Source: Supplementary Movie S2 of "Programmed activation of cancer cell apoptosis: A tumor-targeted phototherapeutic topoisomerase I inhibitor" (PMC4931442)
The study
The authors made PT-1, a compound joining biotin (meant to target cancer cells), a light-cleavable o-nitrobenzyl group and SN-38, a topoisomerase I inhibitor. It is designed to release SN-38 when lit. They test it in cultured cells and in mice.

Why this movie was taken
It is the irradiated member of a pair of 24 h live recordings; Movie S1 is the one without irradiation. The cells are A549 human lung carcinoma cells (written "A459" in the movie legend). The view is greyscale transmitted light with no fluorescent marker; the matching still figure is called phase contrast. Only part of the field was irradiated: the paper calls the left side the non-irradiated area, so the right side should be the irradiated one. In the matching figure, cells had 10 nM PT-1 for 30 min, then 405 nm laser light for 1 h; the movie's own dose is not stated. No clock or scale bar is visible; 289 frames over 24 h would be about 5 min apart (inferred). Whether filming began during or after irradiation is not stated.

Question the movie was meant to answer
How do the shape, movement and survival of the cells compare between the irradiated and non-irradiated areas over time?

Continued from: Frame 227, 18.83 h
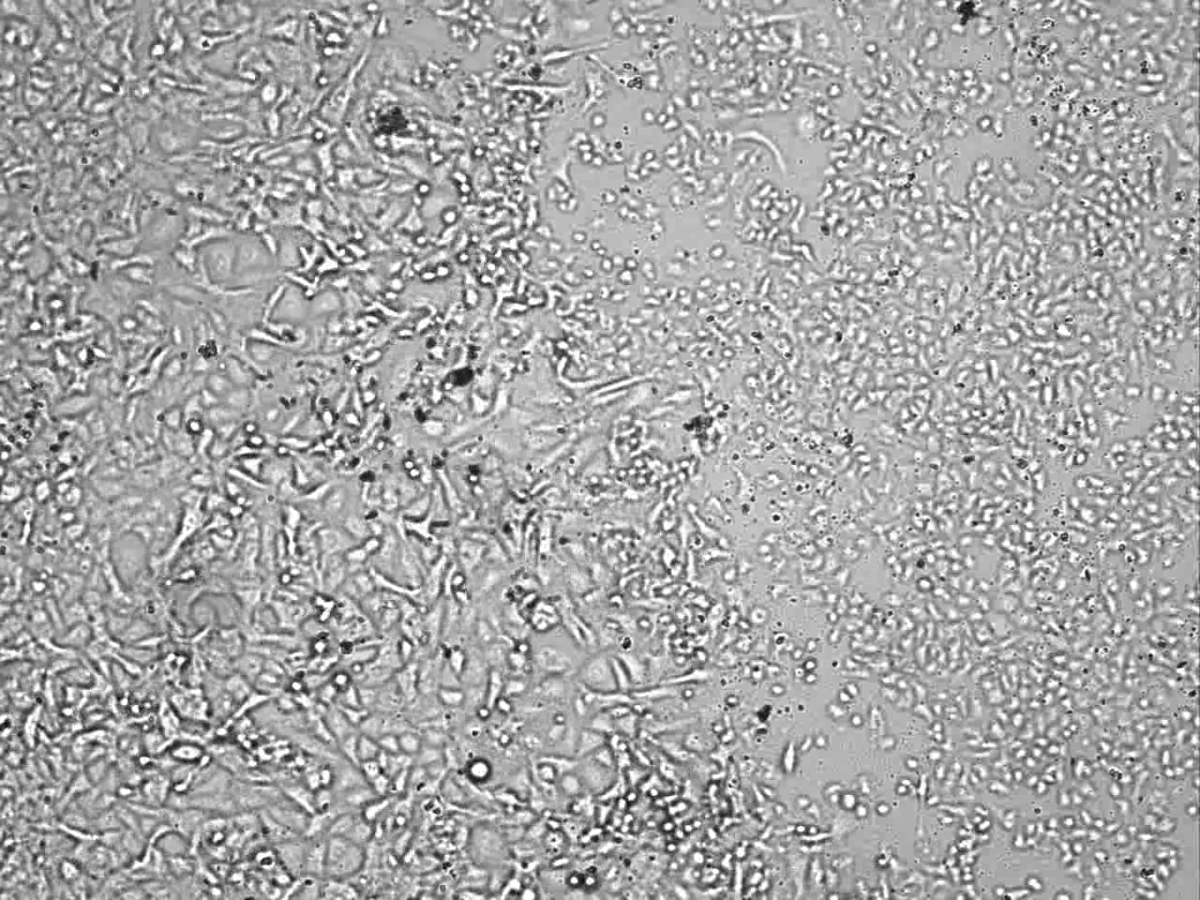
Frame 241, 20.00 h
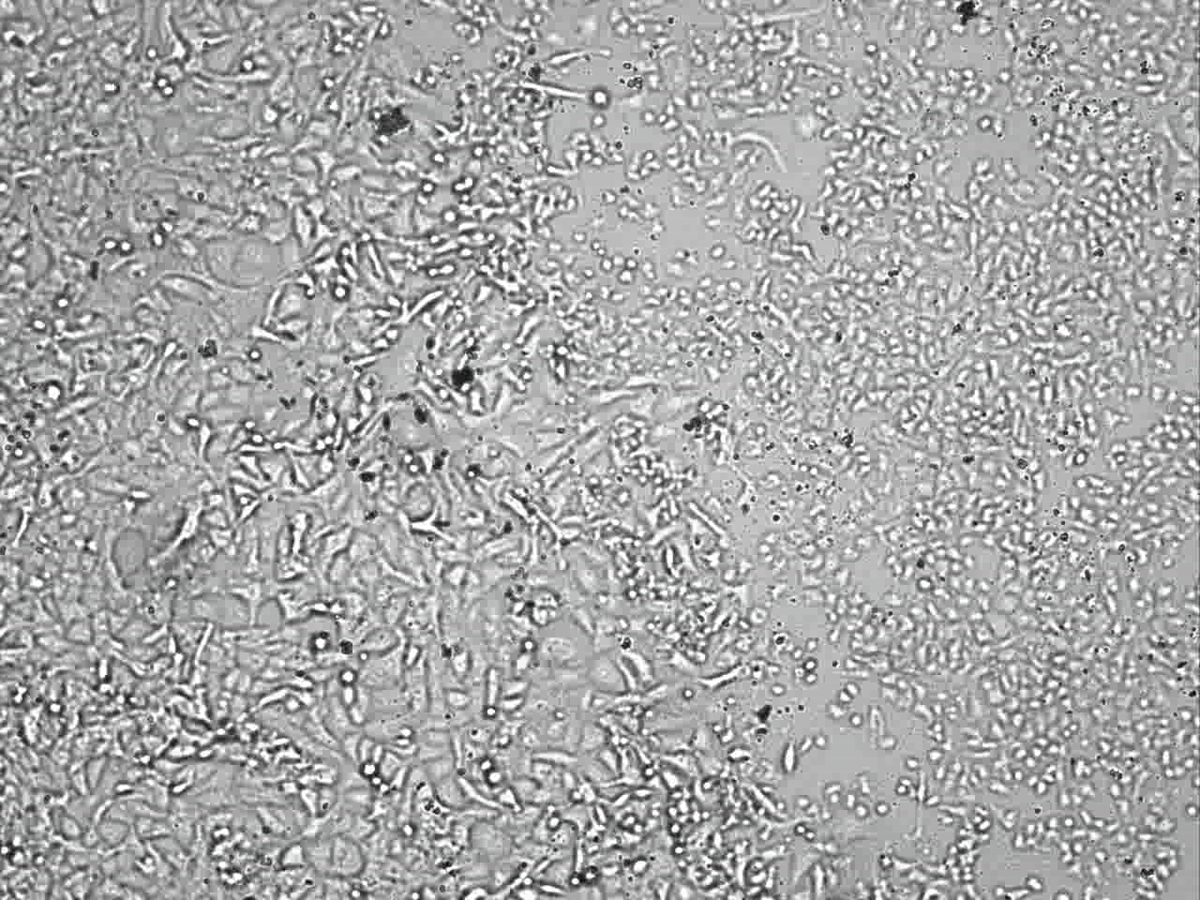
The non-irradiated cells keep dividing, one of them in an abnormal way. The large sphere that rounded at about 18.5 h stays round through 19.50 h, turns triangular at 19.58 h and is three rounded bodies at 19.67-19.75 h, then two at 19.83-20.00 h. Three bodies within minutes fit a tripolar division in which two products stay or rejoin together; apoptotic fragmentation would more often give many uneven pieces, but is not excluded. Cancer cells can survive spontaneous multipolar mitosis (PMC13325660), so this need not be a drug effect. The lobed cell higher up resolves into two clear bodies by 19.33 h, so its long rounding probably ended in division. Another sphere, round from 19.17 h, is double by 19.83-20.00 h. Two neighbouring cells also round up together at 19.00 h, and the lower one becomes two smaller bodies from 19.58 h; this short row persists at 20.00 h.

Above the star-shaped cell, a smooth, rounded patch opens by about 19.42 h and persists, either a gap pulled open by contracting neighbours or a very flat cell. At the front, slender cells still point toward the debris but look thinner and shorter. In the upper gap, a spread, branched cell rounds up in place by 19.92 h at the tip of a slender neighbour.

The crescent and most shrunken cells remain fixed.

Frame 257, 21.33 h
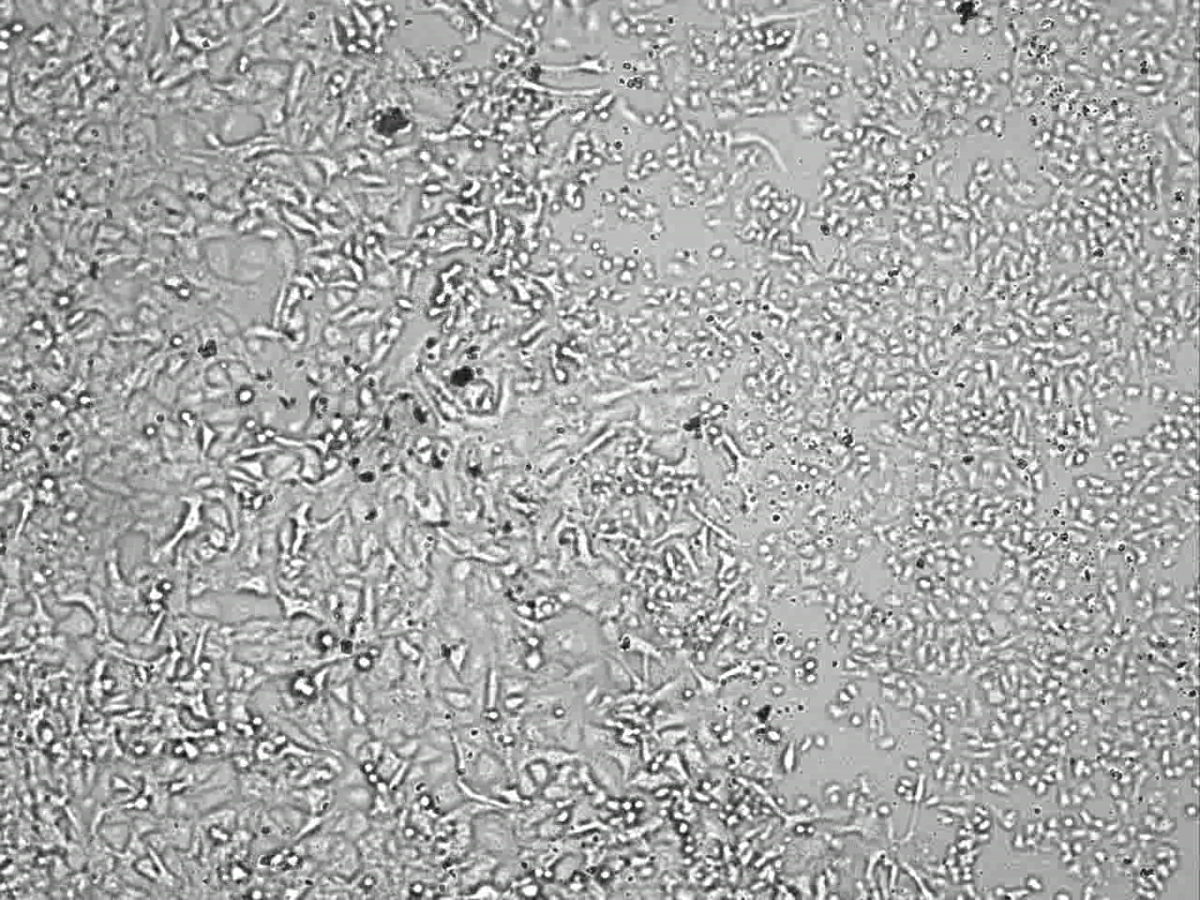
Several non-irradiated cells complete division past 21 h, and a cell in the upper gap divides as well. Beside the upper smooth patch, one cell is a large sphere at 20.25-20.67 h, two bodies by 20.92-21.08 h and elongated by 21.33 h. Across the patch, another sphere stays round from 20.25 to 20.92 h, is double at 21.08 h and starts to flatten by 21.33 h. In the gap, the sphere at the slender cell's tip is already two bodies at 20.33 h, stays a pair to 20.92 h and becomes elongated cells by 21.33 h. That sequence shows the rounded gap cell was in mitosis rather than dead. Dividing there adds cells at the front as well as those that crawl in.

Not every rounded cell succeeds. Two spheres beside debris stay round throughout; after several hours in that state, arrest, loose attachment or death is likelier than a slow mitosis. Near them, an arched, elongated cell contracts within about ten minutes into a rough, lobed body at 20.58 h, which persists; abrupt loss of adhesion followed by cortical blebbing in a dying cell, or a small clump, could produce it.

The crescent and most shrunken cells still keep their positions, so there is no general recovery in the presumed irradiated area.

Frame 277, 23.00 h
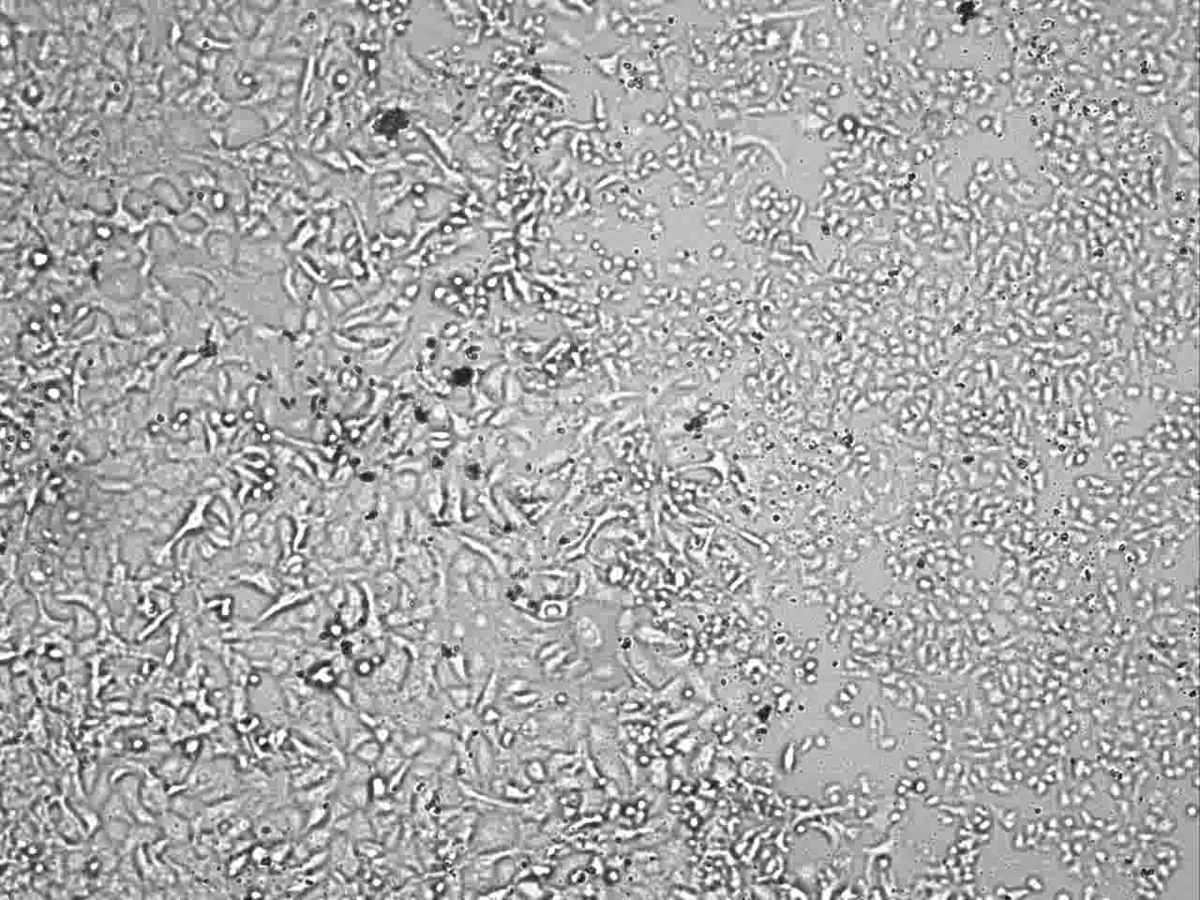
The non-irradiated cells keep dividing to 23 h. At one end of the lower smooth patch, a flat cell with a visible nucleus gives way to a sphere at 21.92-22.42 h, which is two bodies by 22.75 h and an angular form by 23.00 h, as expected for mitosis without long delay. A smaller sphere below it is a pair by 22.58 h. A sphere higher in the sheet splits by 21.92 h and loses its round form by 22.42 h. By contrast, two spheres beside debris and the nearby lobed body stay rounded throughout, favouring arrest, loose attachment or death.

The lower patch narrows as neighbours move in. What remains of it, like the broad, flat cell toward the gap with its clear oval nucleus, is probably thinly spread cell rather than empty substrate. Senescence-like enlargement after sublethal topoisomerase damage is possible, but ordinary spreading would look the same.

In the presumed irradiated area, a cell near the upper gap rounds up in place at 22.25-22.33 h and stays a sphere through 22.92 h. Rounding from a flat state fits mitotic entry better than a drifting cell, though no daughters are visible yet. The crescent and most shrunken cells stay fixed.

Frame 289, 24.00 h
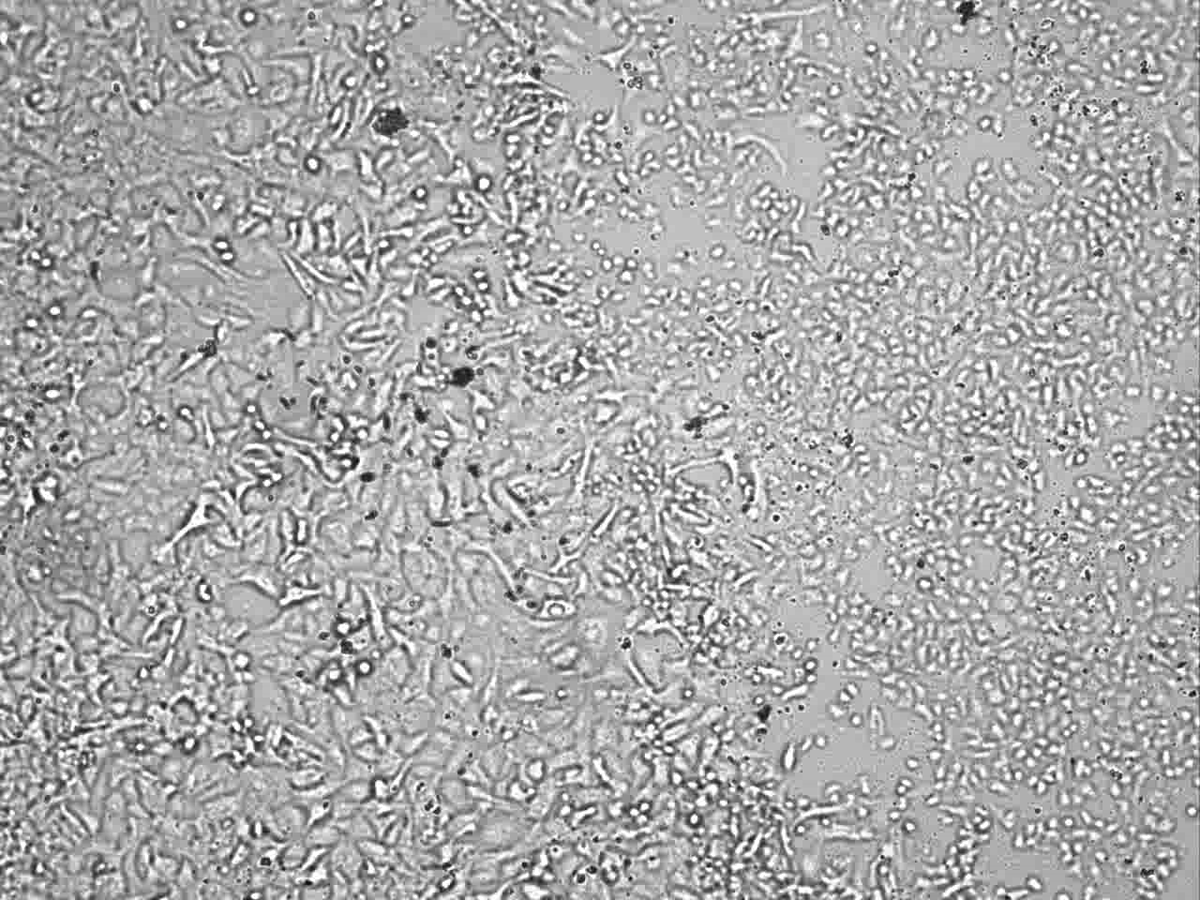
The non-irradiated cells are still dividing at the end of the recording. In the upper smooth patch, a pale, rounded cell becomes a bright sphere by 23.17 h, elongates by 23.83 h and is two touching bodies at 24.00 h, as expected for mitotic rounding and cytokinesis at a normal pace. Slender neighbours stretch into that patch from about 23.67 h. At the front, an angular cell below the debris extends arms into an arch, so adhesion and protrusion also persist. Several new spheres are mitotic candidates, but the two beside debris stay round, so arrest or death there remains likely.

In the presumed irradiated area, the sphere near the upper gap elongates by 23.08 h, splits into two bodies at 23.25 h and leaves a pale, flattening cell and a compact one by 24.00 h. Rounding for under an hour and then splitting in two is most simply a division, so a rare cell there still cycles at the end. The crescent and most shrunken cells stay fixed.

Over 24 h, loss of spreading and motility therefore stays regional. That fits light-localized injury, but separating SN-38 from 405 nm damage needs an irradiated, drug-free control, which an unirradiated movie cannot supply.

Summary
PT-1 is designed to stay inert until 405 nm light frees SN-38, which traps topoisomerase I and turns replication forks into sites of DNA breakage. A549 cells that escape injury should keep using adhesion, actomyosin and the cell cycle to crawl and divide. At 0.00 h the presumed irradiated cells are already small and separated, while the non-irradiated cells are spread and in contact, so the injury probably preceded filming. By 2.75 h slender cells from the living sheet extend into the bare gap, and by about 11.7 h a cell in the gap reaches the debris across it. The boundary of the moving population shifts by about one sixth of the field's width over the recording. Rounding, cleavage and respreading recur throughout the sheet, and lone cells in the gap also divide (6.33-7.75, 8.25-9.58 and 19.92-21.33 h), so the gap fills by division as well as migration. Some rounded cells never reopen: two beside debris stay round from 16.3 and 17.6 h to the end. Most shrunken cells hold their positions for 24 h, but a few among them respread, crawl or divide.

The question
The movie answers this partly. Non-irradiated cells stay spread, migrate, divide and partly fill the gap. The pattern of shrunken cells well inside the presumed irradiated area at 24.00 h still resembles that at 1.08 h closely (correlation about 0.87, against about 0.05 in the living sheet). In two-hour windows no more than about 1% of that deep area changes visibly, against roughly two thirds or more of the sheet. The unirradiated companion recording shows a nearly continuous sheet moving everywhere, with no still zone. The regional contrast in shape and movement is therefore clear. Survival is less certain: such stillness suggests that most of those cells were dead or severely injured before filming, but no viability marker confirms it, and I saw no general wave of blebbing, lysis or detachment. The collapse itself was not recorded. SN-38 release cannot be separated from light damage, by-product toxicity or differences present beforehand without a pre-irradiation recording and an irradiated, drug-free control. Light alone is a real alternative, since in other cell lines damage rises steeply at shorter wavelengths (PMC4611486).

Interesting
First, the shrunken cells stay attached and keep their arrangement for 24 h instead of visibly fragmenting. This could mean rapid, non-apoptotic death that leaves corpses stuck down, or living cells without motility; I am confident of the pattern but not its cause. Propidium iodide, annexin V and caspase reporters, filmed from before irradiation, would separate these.

Second, rare cells inside the presumed irradiated area survive. One stays round for about 5 h, spreads, and divides at 10.17-11.25 h; pale cells in the upper part spread and one becomes a crescent by 15.50 h; another cell near the upper gap probably divides at 22.33-23.25 h. They may have received less light or drug, been outside S phase, or settled there from the medium. I am fairly sure of the first division, unsure why it was spared. Lineage labels, a light-dose map and an S-phase reporter would test this.

Third, divisions in the sheet are not all normal: one large cell splits three ways at 19.67-19.75 h, others stay round for over an hour, and broad, flat cells with clear nuclei lie near the front late on (24.00 h). Sublethal SN-38 could contribute, either diffused from the irradiated side or from uncleaved PT-1; a related 2-nitrobenzyl SN-38 was less toxic than SN-38 but not inert (PMC6222813). Tumour cells also do this untreated, so confidence is low. γH2AX, p21 and EdU staining against distance from the irradiated edge, with light-only and drug-only controls, would distinguish them.

